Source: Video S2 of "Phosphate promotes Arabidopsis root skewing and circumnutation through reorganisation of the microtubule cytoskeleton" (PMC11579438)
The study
The authors grow Arabidopsis thaliana seedlings on agar plates with different phosphate concentrations and measure root length, growth rate and the direction in which roots grow. They compare two wild-type ecotypes, Col-0 and Ws-4.

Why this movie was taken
It follows root growth over several days at 1250 µM phosphate; a companion movie uses 300 µM. Col-0 is on the left and Ws-4 on the right, on the same plate. No fluorescent marker or stain is described for this movie; it is a greyscale view from a phone camera with a macro lens in front of the plate. The plate stands tilted at 70°. Images were taken every 10 min under 16 h light : 8 h dark; none could be captured in the dark, so expect jumps between days. The paper describes about 6 days of growth, but the exact span of this file is not stated. The green clock appears to be time of day, not elapsed time. The black bars at the top are not explained. No scale bar.

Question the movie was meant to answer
How do root length, growth rate and root angle change over time in the two ecotypes at this phosphate concentration?

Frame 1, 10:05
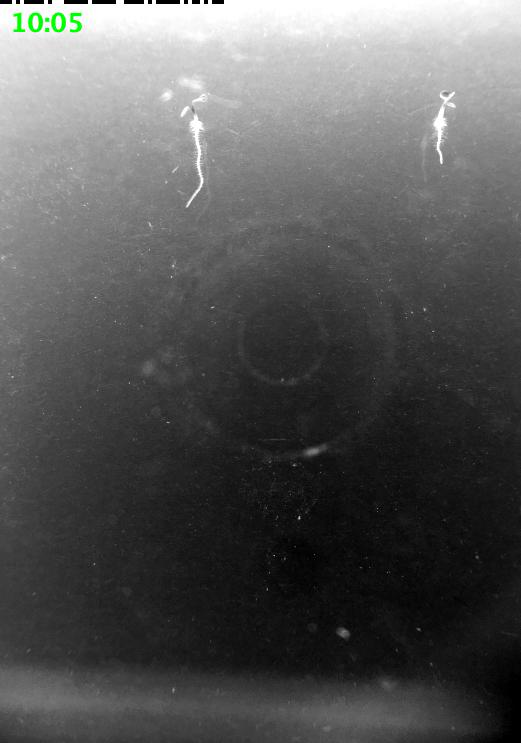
Two young Arabidopsis seedlings, Col-0 and Ws-4, are each extending a single primary root down tilted agar with plentiful phosphate. Such a root normally lengthens only near its tip: the meristem supplies cells, the elongation zone stretches them, and older cells then stop growing and put out root hairs. Starch-filled columella cells in the cap sense gravity, and auxin redistributed to the lower flank slows elongation there, bending the tip downward. On a 70° plate gravity also presses the tip against the agar, and in other studies this contact produces waving and sideways skewing, with WS skewing strongly while Col-0 waves but hardly skews (PMC5286820). The movie tests how the two genotypes balance these cues and how fast they grow.

Both seedlings are already established, with cotyledons emerged and a dense collar of hairs where hypocotyl meets root. Hairs fringe the older root while the tips are smooth, as expected of tissue still elongating. Col-0's root is about twice as long as that of Ws-4, from either earlier germination or faster growth; one frame cannot separate these. Col-0 has also bent, its youngest stretch slanting away from the Ws-4 seedling, whereas Ws-4 points nearly straight down with a slight kink. Once anchored by hairs, older segments should keep their shape, so each root is an approximate record of how it was steered.

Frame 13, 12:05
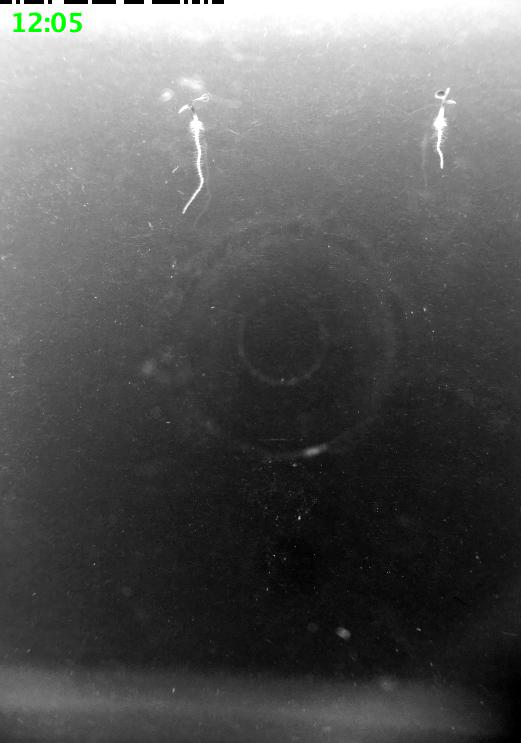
Both roots are lengthening steadily in daylight, and the new tissue appears only at the tips. The older, hair-bearing segments and their bends stay in place, which supports growth confined to the apical zone. Over two hours Col-0 adds roughly a tenth of its root length. Ws-4 adds visibly less in absolute terms, but a similar fraction of its shorter root. Young Arabidopsis roots typically accelerate as the meristem and elongation zone enlarge, so Ws-4 may simply be younger rather than inherently slower.

Col-0's tip keeps its slant, about 30–40° from the plate's downward line, with no sign yet of gravitropic correction. Both flanks are therefore probably elongating almost equally, with surface contact or skewing offsetting the pull downward. Ws-4 stays close to vertical, so the stronger skew often reported for Ws is not evident here.

The cotyledons of both seedlings also shift, probably through uneven growth or turgor in the petioles or hypocotyl.

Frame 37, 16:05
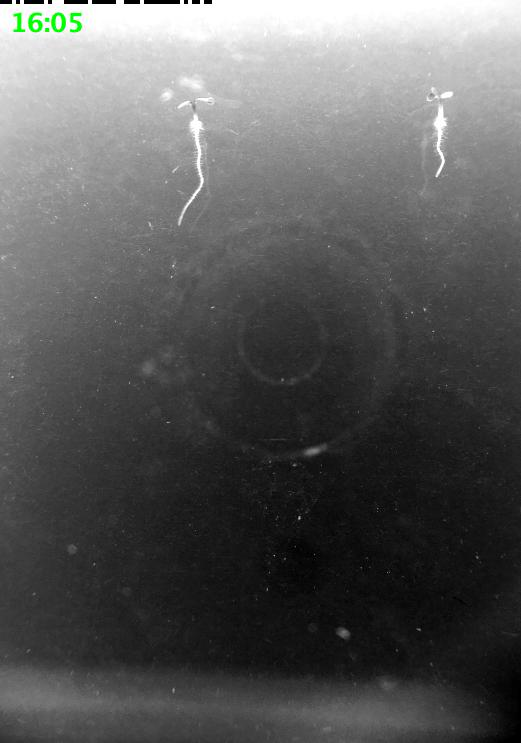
The two roots are now steering differently. Col-0's newest tissue runs only about 20° from the downward line, against 30–40° before, so its tip is gently turning back down. This is the gravitropic correction that was missing earlier, probably slightly slower elongation on the lower flank. The older bend stays fixed above it.

Ws-4 does the opposite: its tip grows almost straight down until about 13:25, then veers toward the Col-0 seedling, ending roughly 25–30° off vertical. The earlier note that Ws-4 lacks skew therefore no longer holds, though one bend could equally be the first half of a wave. Both roots deviate to the same side, hinting at a shared bias from surface contact or handed cell expansion.

Col-0 still adds more length, but Ws-4 gains more relative to its size (about 22% versus 14%), consistent with a younger root. Ws-4's cotyledons also spread toward horizontal.

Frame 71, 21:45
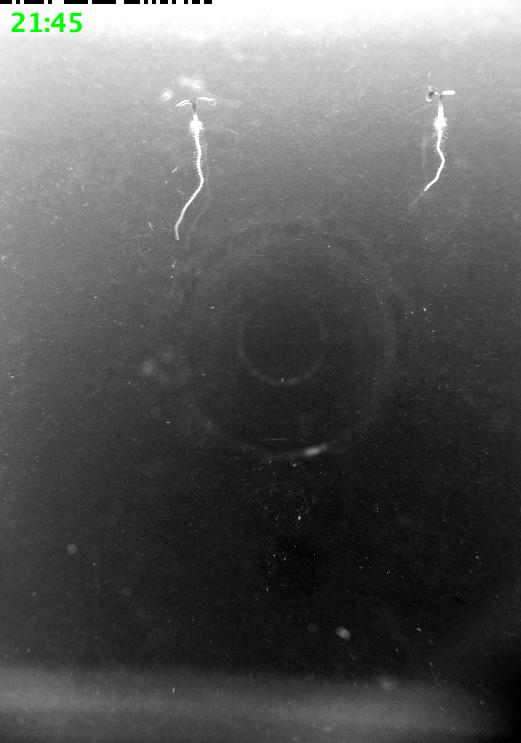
The two roots now steer in clearly opposite ways. Col-0 completes its gravitropic correction: its newest tissue reaches the downward line by about 20:00 and then edges slightly past it, which could begin a reverse wave. Ws-4 keeps growing obliquely at about 25° until about 20:00, then swings further from vertical, its last segment lying roughly 45° off. Its columella should be sensing that tilt, so contact with the agar, handed cell expansion or weaker gravitropic bending is probably outweighing the auxin-driven correction. This fits the skew often reported for Ws, although a large wave remains possible. Col-0's return weakens the idea of a lasting bias shared by both roots.

Ws-4 now also adds slightly more length than Col-0, reversing the earlier order. Ws-4 seems to be accelerating while Col-0 slows a little, as expected if Ws-4 is the younger root with an enlarging growth zone. The faint line ahead of its tip is a reflection of the root, not new growth.

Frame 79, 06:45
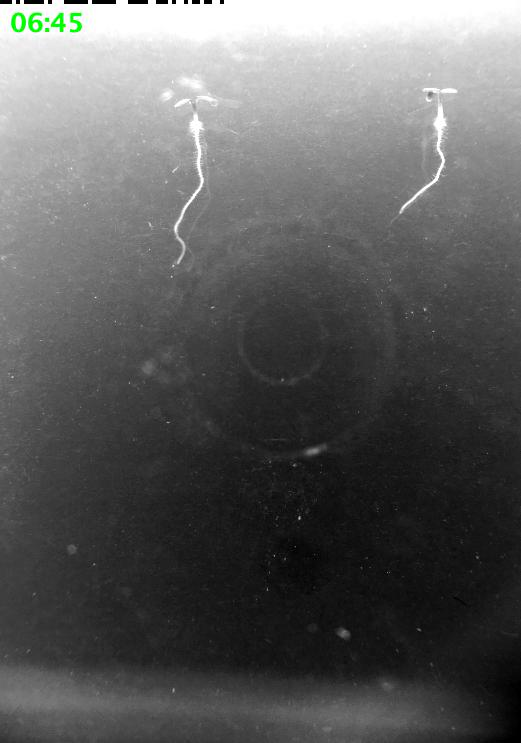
Both roots keep elongating through the night, so their growth zones stay supplied when photosynthesis stops, probably from starch and remaining seed reserves. Over nine hours Col-0 adds roughly a quarter of its length. Ws-4 adds nearly half of its own length and slightly more in absolute terms, supporting the idea that it is catching up. Growth during the dark gap can only be averaged.

The overnight tissue records two steering patterns. Col-0 swings past vertical toward the Ws-4 seedling, then bends back, its tip now about 20° to the other side. This confirms the suspected reverse wave: its faster-elongating flank has switched sides, probably as gravitropic correction alternates with surface contact. Ws-4 lays down an almost straight segment about 45–50° off vertical, so its flanks elongate nearly equally. This makes sustained skew more likely than a large wave, though its very tip may be steepening slightly.

Ws-4's cotyledons now lie flatter and slightly higher, probably through petiole or hypocotyl growth.

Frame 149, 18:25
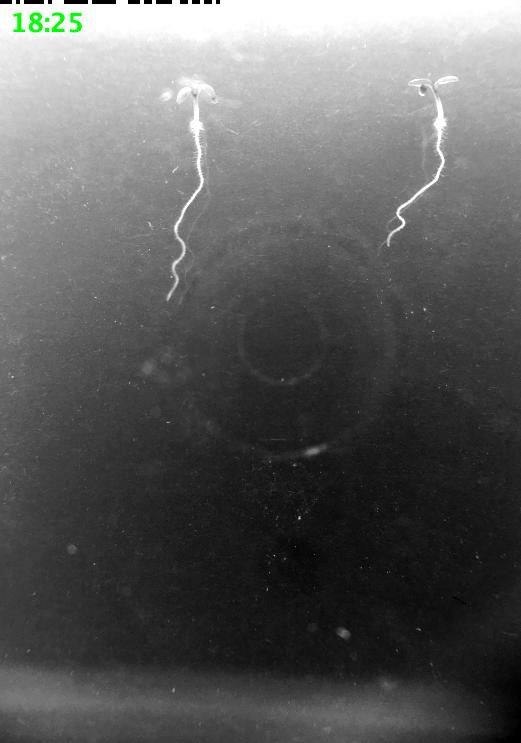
Ws-4 breaks out of its long oblique run and makes a full wave. Its tip turns downward, reaching vertical by about 09:45 and barely passing it around 10:45, then swings toward Col-0 again, standing roughly 40° off by early afternoon, before steepening to almost vertical by 18:25. Its columella can therefore still drive bending, and the earlier preference for sustained skew over waving was too strong: Ws-4 does both. The stretch just behind the tip, first laid nearly vertical, is itself tilted about 30° away from Col-0 as the tip turns back, so the bend sharpens in tissue not yet anchored by hairs. That fits a model in which a tip held by friction makes the free zone behind it buckle (PMC9187721), probably alternating with gravitropic correction.

Col-0 makes a shallower wave: its tip reaches vertical in mid-morning, overshoots by about 10° around midday, and ends about 25° off on the other side. Both roots return to the same side, reviving the possibility of a shared directional bias.

Along their curved paths, both add similar lengths, roughly a quarter of Col-0's root and over a third of Ws-4's. Ws-4's acceleration seems to be leveling off, while its wave costs it downward progress.

Both shoots rise as their hypocotyls lengthen; Ws-4's also leans toward Col-0.

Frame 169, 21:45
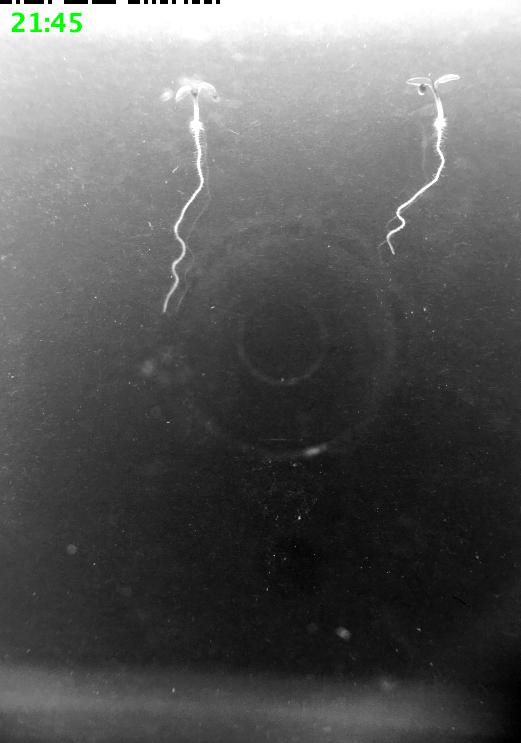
Ws-4 starts another half-wave while Col-0 stays on one course. Ws-4's tip steepens, passes through vertical at roughly 18:35 and ends about 20–25° off, pointing away from Col-0. Its faster-elongating flank has therefore switched again. Because the bend continues past vertical, gravitropism alone does not explain it. Delayed auxin-driven correction could overshoot, or contact with the agar or circumnutation could add to the turn. The repeated bends, closer together than its long overnight slant, strengthen the case for waving on top of an earlier skew.

Col-0 lays down almost straight tissue, easing from about 26° to 12–15° off vertical, probably by mild gravitropic correction. The two tips now lean to opposite sides, so their last agreement says little about a shared bias.

Col-0 adds about 7% of its length and Ws-4 about 6–8%, so Col-0 again gains slightly more in absolute terms. This supports Ws-4's acceleration having ended, though the interval is short.

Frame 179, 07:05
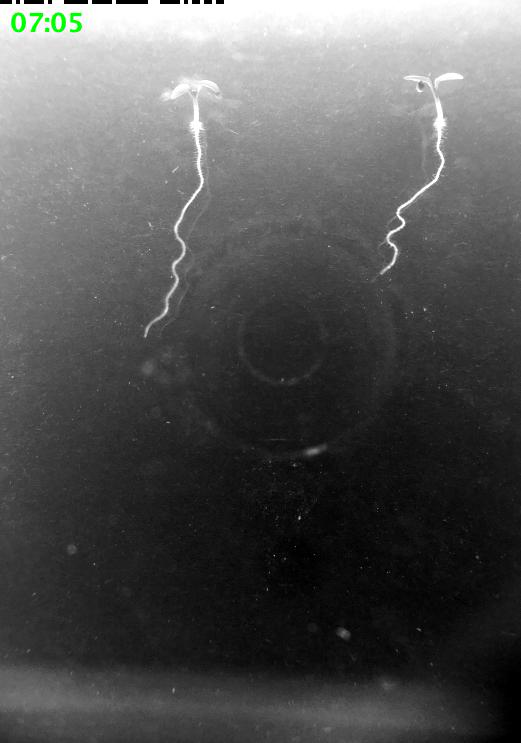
Both roots keep elongating through a second night, and each starts a new bend toward the same side. Ws-4 reverses its last turn, with its tip passing back through vertical and ending about 45–50° off, toward Col-0. Col-0 lays down tissue at about 50° away from Ws-4, then eases to about 20–25° by morning. This continues Ws-4's alternation of the faster-elongating flank and shows Col-0 still waves too, probably through gravitropic correction interacting with surface contact or circumnutation. The timing within the dark is unknown.

The shared bias I discounted last time now looks more likely: measured from collar to tip, both roots have drifted that way, Col-0 by about 13° and Ws-4 by about 22°. That fits the stronger Ws skew reported elsewhere, though there is only one root per ecotype here.

Both add about 16–17% of their length, so Col-0's increment is roughly a quarter to a third larger and its lead widens. Col-0's overnight rate matches its average of the previous day and Ws-4's is a little lower, so the carbon supply apparently lasts the night.

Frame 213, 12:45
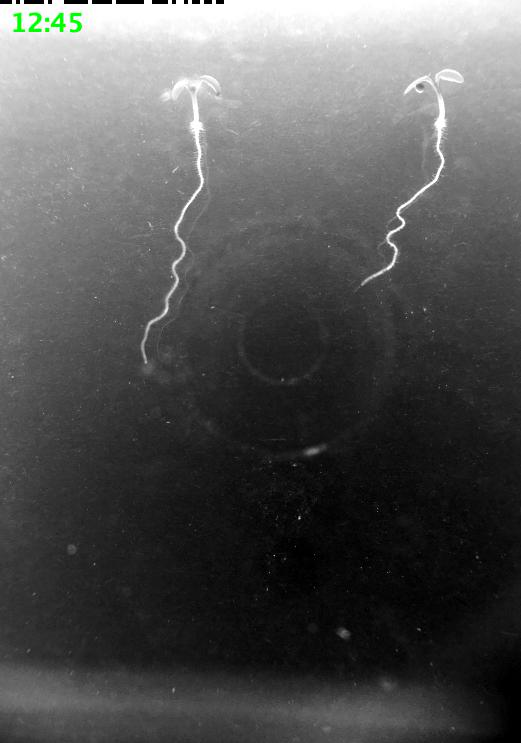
Col-0 corrects its slant while Ws-4 turns further from gravity. Col-0's tip curves smoothly from its morning slant through vertical late in the morning and ends roughly 15° toward the Ws-4 side. Its faster-elongating flank has therefore switched, and the small overshoot fits the start of another half-wave, probably auxin-driven correction combined with surface contact or circumnutation.

Ws-4 lays down a nearly straight run about 60° off vertical, with only its very tip pointing a little more steeply, at about 50°. This resembles its first long slant, so skew again outlasts gravitropic correction, supporting the stronger Ws-4 bias, though a slow wave remains possible.

Col-0 adds about 11% of its length and Ws-4 about 12%, so Col-0 again gains slightly more in absolute terms. Both grow faster than their overnight averages, either because night growth is somewhat slower or because their growth zones are still enlarging with age.

One Ws-4 cotyledon droops while the other lifts, probably through uneven petiole or hypocotyl growth.

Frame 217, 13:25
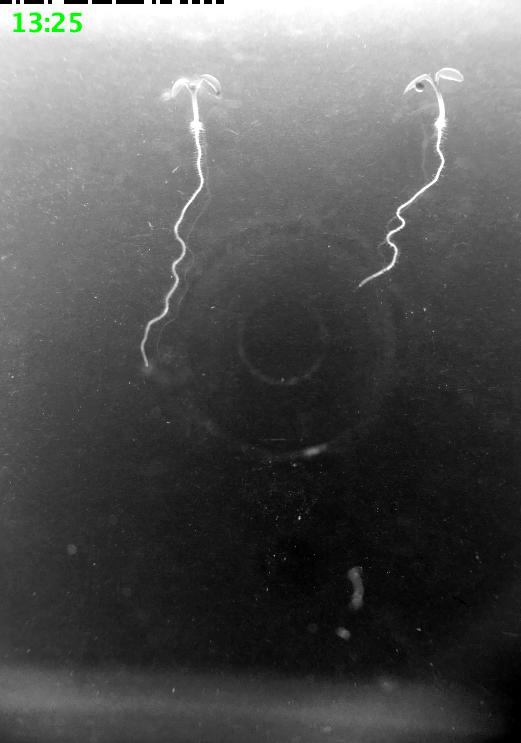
Both roots simply continue their courses, as expected for 40 minutes at the rates seen earlier today. Each apical growth zone adds roughly 1% to its root's length, too little to rank the ecotypes or detect a change in rate. Col-0's tip still points slightly past vertical, toward the Ws-4 side, so its latest half-wave has neither clearly grown nor reversed.

Ws-4's tip extends along its oblique run without a clear downward turn. Its flanks are therefore probably still elongating almost equally, with contact or skewing offsetting gravitropic correction. That is compatible with the skew interpretation, but the interval is too short to exclude a slow wave, since its earlier long slant lasted many hours before bending.

The elongated patch that appears abruptly at 13:15 well below Ws-4 is connected to neither root and is probably condensation on the plate, not new growth.

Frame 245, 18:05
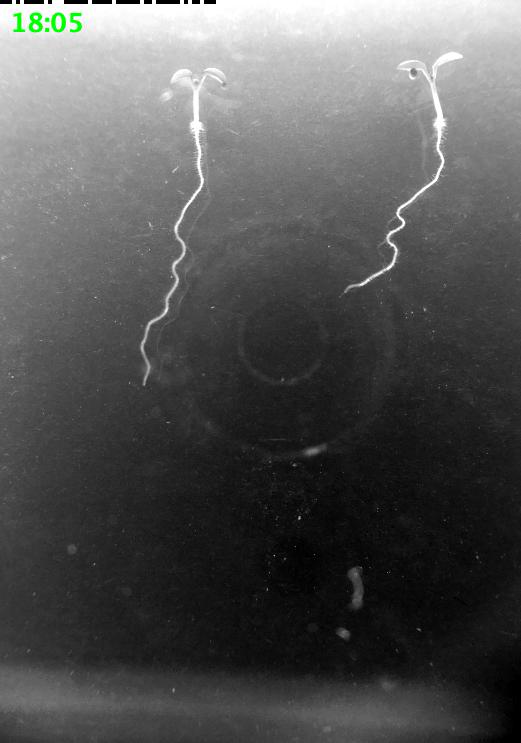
Both roots bend, but Col-0 reverses its course while Ws-4 has only begun to correct. Col-0's overshoot toward Ws-4 ends by mid-afternoon. Its tip then swings back through vertical to roughly 15–20° on the other side, so the faster-elongating flank has switched and the suspected half-wave is confirmed.

Ws-4's zone just behind the tip flattens, settling about 75° off vertical, while its very tip keeps pointing at about 45–50° and so forms a downward hook. The columella is therefore probably still directing the tip downward, by slower elongation on its lower flank, even as the unanchored tissue behind is carried sideways. The young tip also looks dimmer, perhaps because it changed depth or contact at the agar.

Each root adds roughly 7–8% of its length, with Col-0's increment slightly larger, and probably a little more slowly than this morning in Col-0.

Ws-4's drooping cotyledon rises again and both petioles show more clearly, consistent with petiole and hypocotyl growth. The dark body it carries is probably a retained seed coat.

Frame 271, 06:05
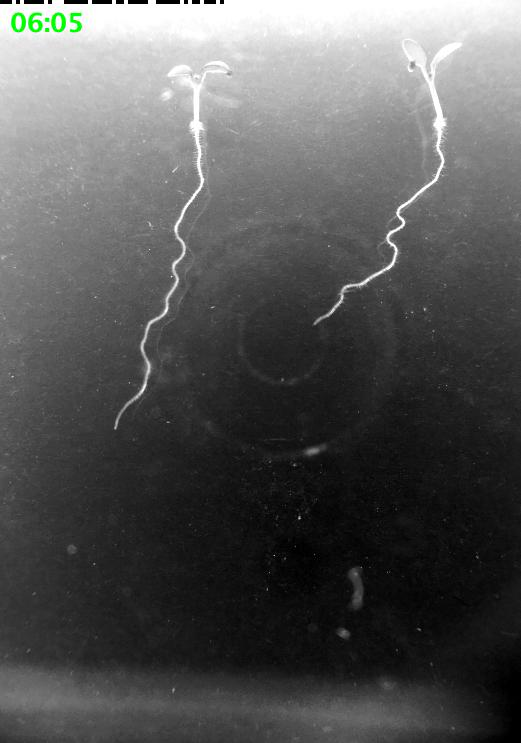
Both roots grow through a third night and again leave oblique tissue leaning to the same side. Ws-4 finishes the correction begun earlier: its tip reaches roughly vertical by 20:55–21:45, then in the dark swings back to about 50–55° off, toward Col-0. Col-0 lays down tissue at about 45°, then eases to roughly 15–20°, much like last night. Each root has turned to the same side again. The repeated overnight tilt could mean that a light-dependent cue, such as negative phototropism, helps steepen roots by day, but Ws-4 also skewed in daylight, so this is a guess.

From collar to tip, Ws-4 has now drifted about 32° and Col-0 about 15°, strengthening the case for greater Ws skew. Both roots add about 19–20% of their length, but Ws-4's increment is only about four-fifths of Col-0's, both in the evening and overnight, so Col-0's lead keeps widening.

Ws-4's seed-coat-bearing cotyledon has risen steeply, consistent with the night-time lifting known in Arabidopsis.

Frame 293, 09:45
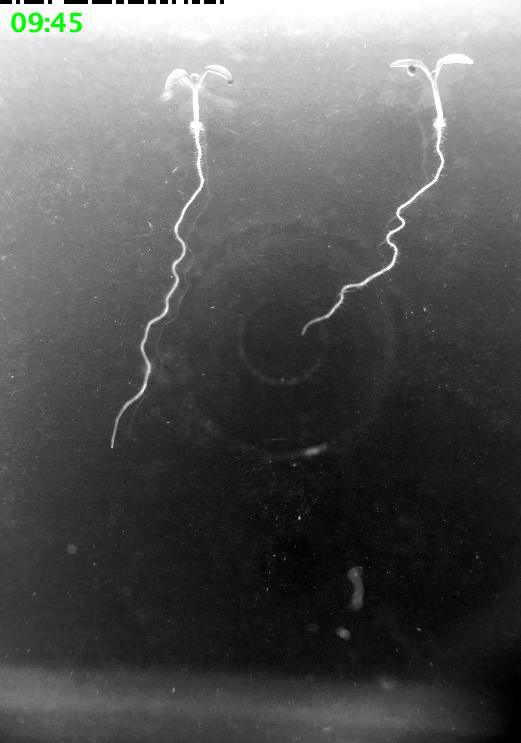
Both roots turn down toward gravity after the lights return, but Col-0 does so at once and Ws-4 only after a delay. Col-0's tip starts about 15–20° off and settles within about 10° of vertical by 08:00, so its lower flank was probably already elongating more slowly than its upper one when imaging resumed. Ws-4 first stays shallow, around 60° off vertical, until roughly 08:00, then hooks down to about 25–30°, as its faster-elongating flank becomes the upper one.

This morning steepening fits a light-dependent cue such as negative phototropism, but ordinary gravitropic correction within each root's wave could do the same, and Ws-4's lag argues against an immediate light response.

Each root adds about 6% of its length, so Col-0 gains slightly more in absolute terms.

Ws-4's cotyledons fall from steeply raised to nearly flat, mostly by 08:35. That supports a daily rise-and-fall, probably from unequal growth or turgor across the petioles, while Col-0's move much less.

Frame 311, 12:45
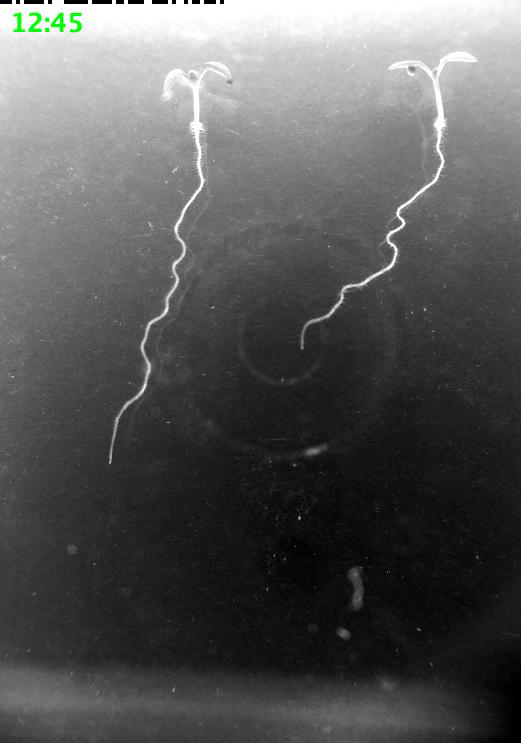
Ws-4 now completes its gravitropic correction, so for the first time since lights-on both tips point close to straight down. Its newest tissue steepens from about 25–35° off vertical to near vertical by around 11:15–11:45 and holds there, while the oblique tissue behind stays fixed as a rounded elbow. Its upper flank must have elongated faster until the tilt was largely removed. The two flanks are now probably nearly balanced. It has not yet overshot clearly, unlike its second-day waves, but a new half-wave may still follow.

Col-0 stays within about 10° of vertical, needing little differential growth. With both steepened by midday, a light-assisted cue remains possible, though gravitropism alone suffices.

Col-0 adds roughly 4% of its length and Ws-4 about 5%, nearly equal absolute increments laid down steadily. Turning therefore costs Ws-4 no visible elongation. Even so, the length gap is now about one and a half times the original head start, so slightly faster growth in Col-0 since the second night has added to it.

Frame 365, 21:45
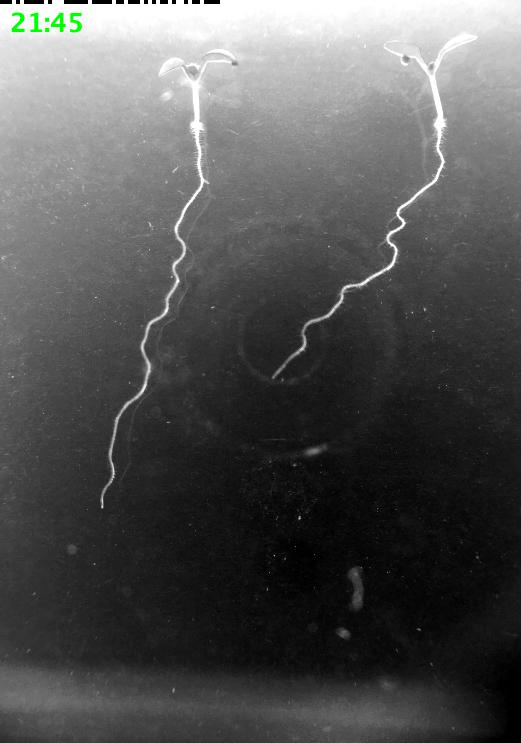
Ws-4 leaves vertical again in full daylight, while Col-0 makes only a shallow wave. Ws-4's tip begins turning toward Col-0 by 14:15, then lays down a nearly straight run about 40–45° off vertical. This weakens my light-assisted steepening idea and favours an endogenous wave or skew, probably shaped by surface contact. Col-0 edges just past vertical, swings to about 30° off around 17:15–20:15, then steepens to near vertical, so gravitropic correction probably regains control quickly.

Each root adds roughly 13–14% of its length. Ws-4's absolute gain is slightly smaller, so it is not catching up. Overall drift stays near 14° in Col-0 and 33° in Ws-4.

A small projection shows on the convex side of Col-0's uppermost bend from late afternoon. Lateral roots often form there in Arabidopsis (PMC4762386), so this may be one emerging, though root hairs could look similar. The first true leaf also bulges up between Col-0's cotyledons, and a smaller bud shows in Ws-4, so both shoot apices are now making new organs.

Ws-4's cotyledons rise before dark, supporting a daily rhythm rather than a response to darkness itself.

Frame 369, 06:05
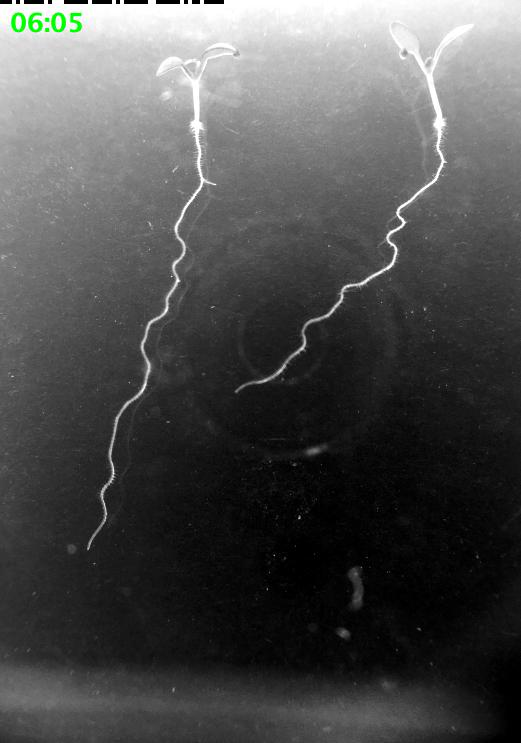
Both roots elongate through a fourth night, and Col-0 now clearly has a lateral root. The projection on the convex side of its uppermost bend has more than doubled in length, whereas root hairs on tissue this old would have stopped growing. This resolves my earlier doubt. In other Arabidopsis work, curvature restricts lateral initiation to the convex side, probably through local auxin differences (PMC4762386). Ws-4 shows a small projection at its own uppermost bend, also on the convex side.

Col-0's main tip edges just past vertical toward Ws-4, then reverses to about 35° off and eases to 25°, continuing its shallow wave. Ws-4 turns almost horizontal, about 75–80° off, before its newest tissue steepens to roughly 50–60°, so gravitropic correction is probably only beginning to counter the skew. From collar to tip, its drift reaches about 37°, while Col-0 stays near 14°.

Each root adds roughly 11–12% of its length, more in absolute terms for Col-0. The average is close to or slightly above the previous daytime rate, suggesting that carbon reserves still sustain the night.

Ws-4's cotyledons stand steeply again, supporting a daily rhythm.

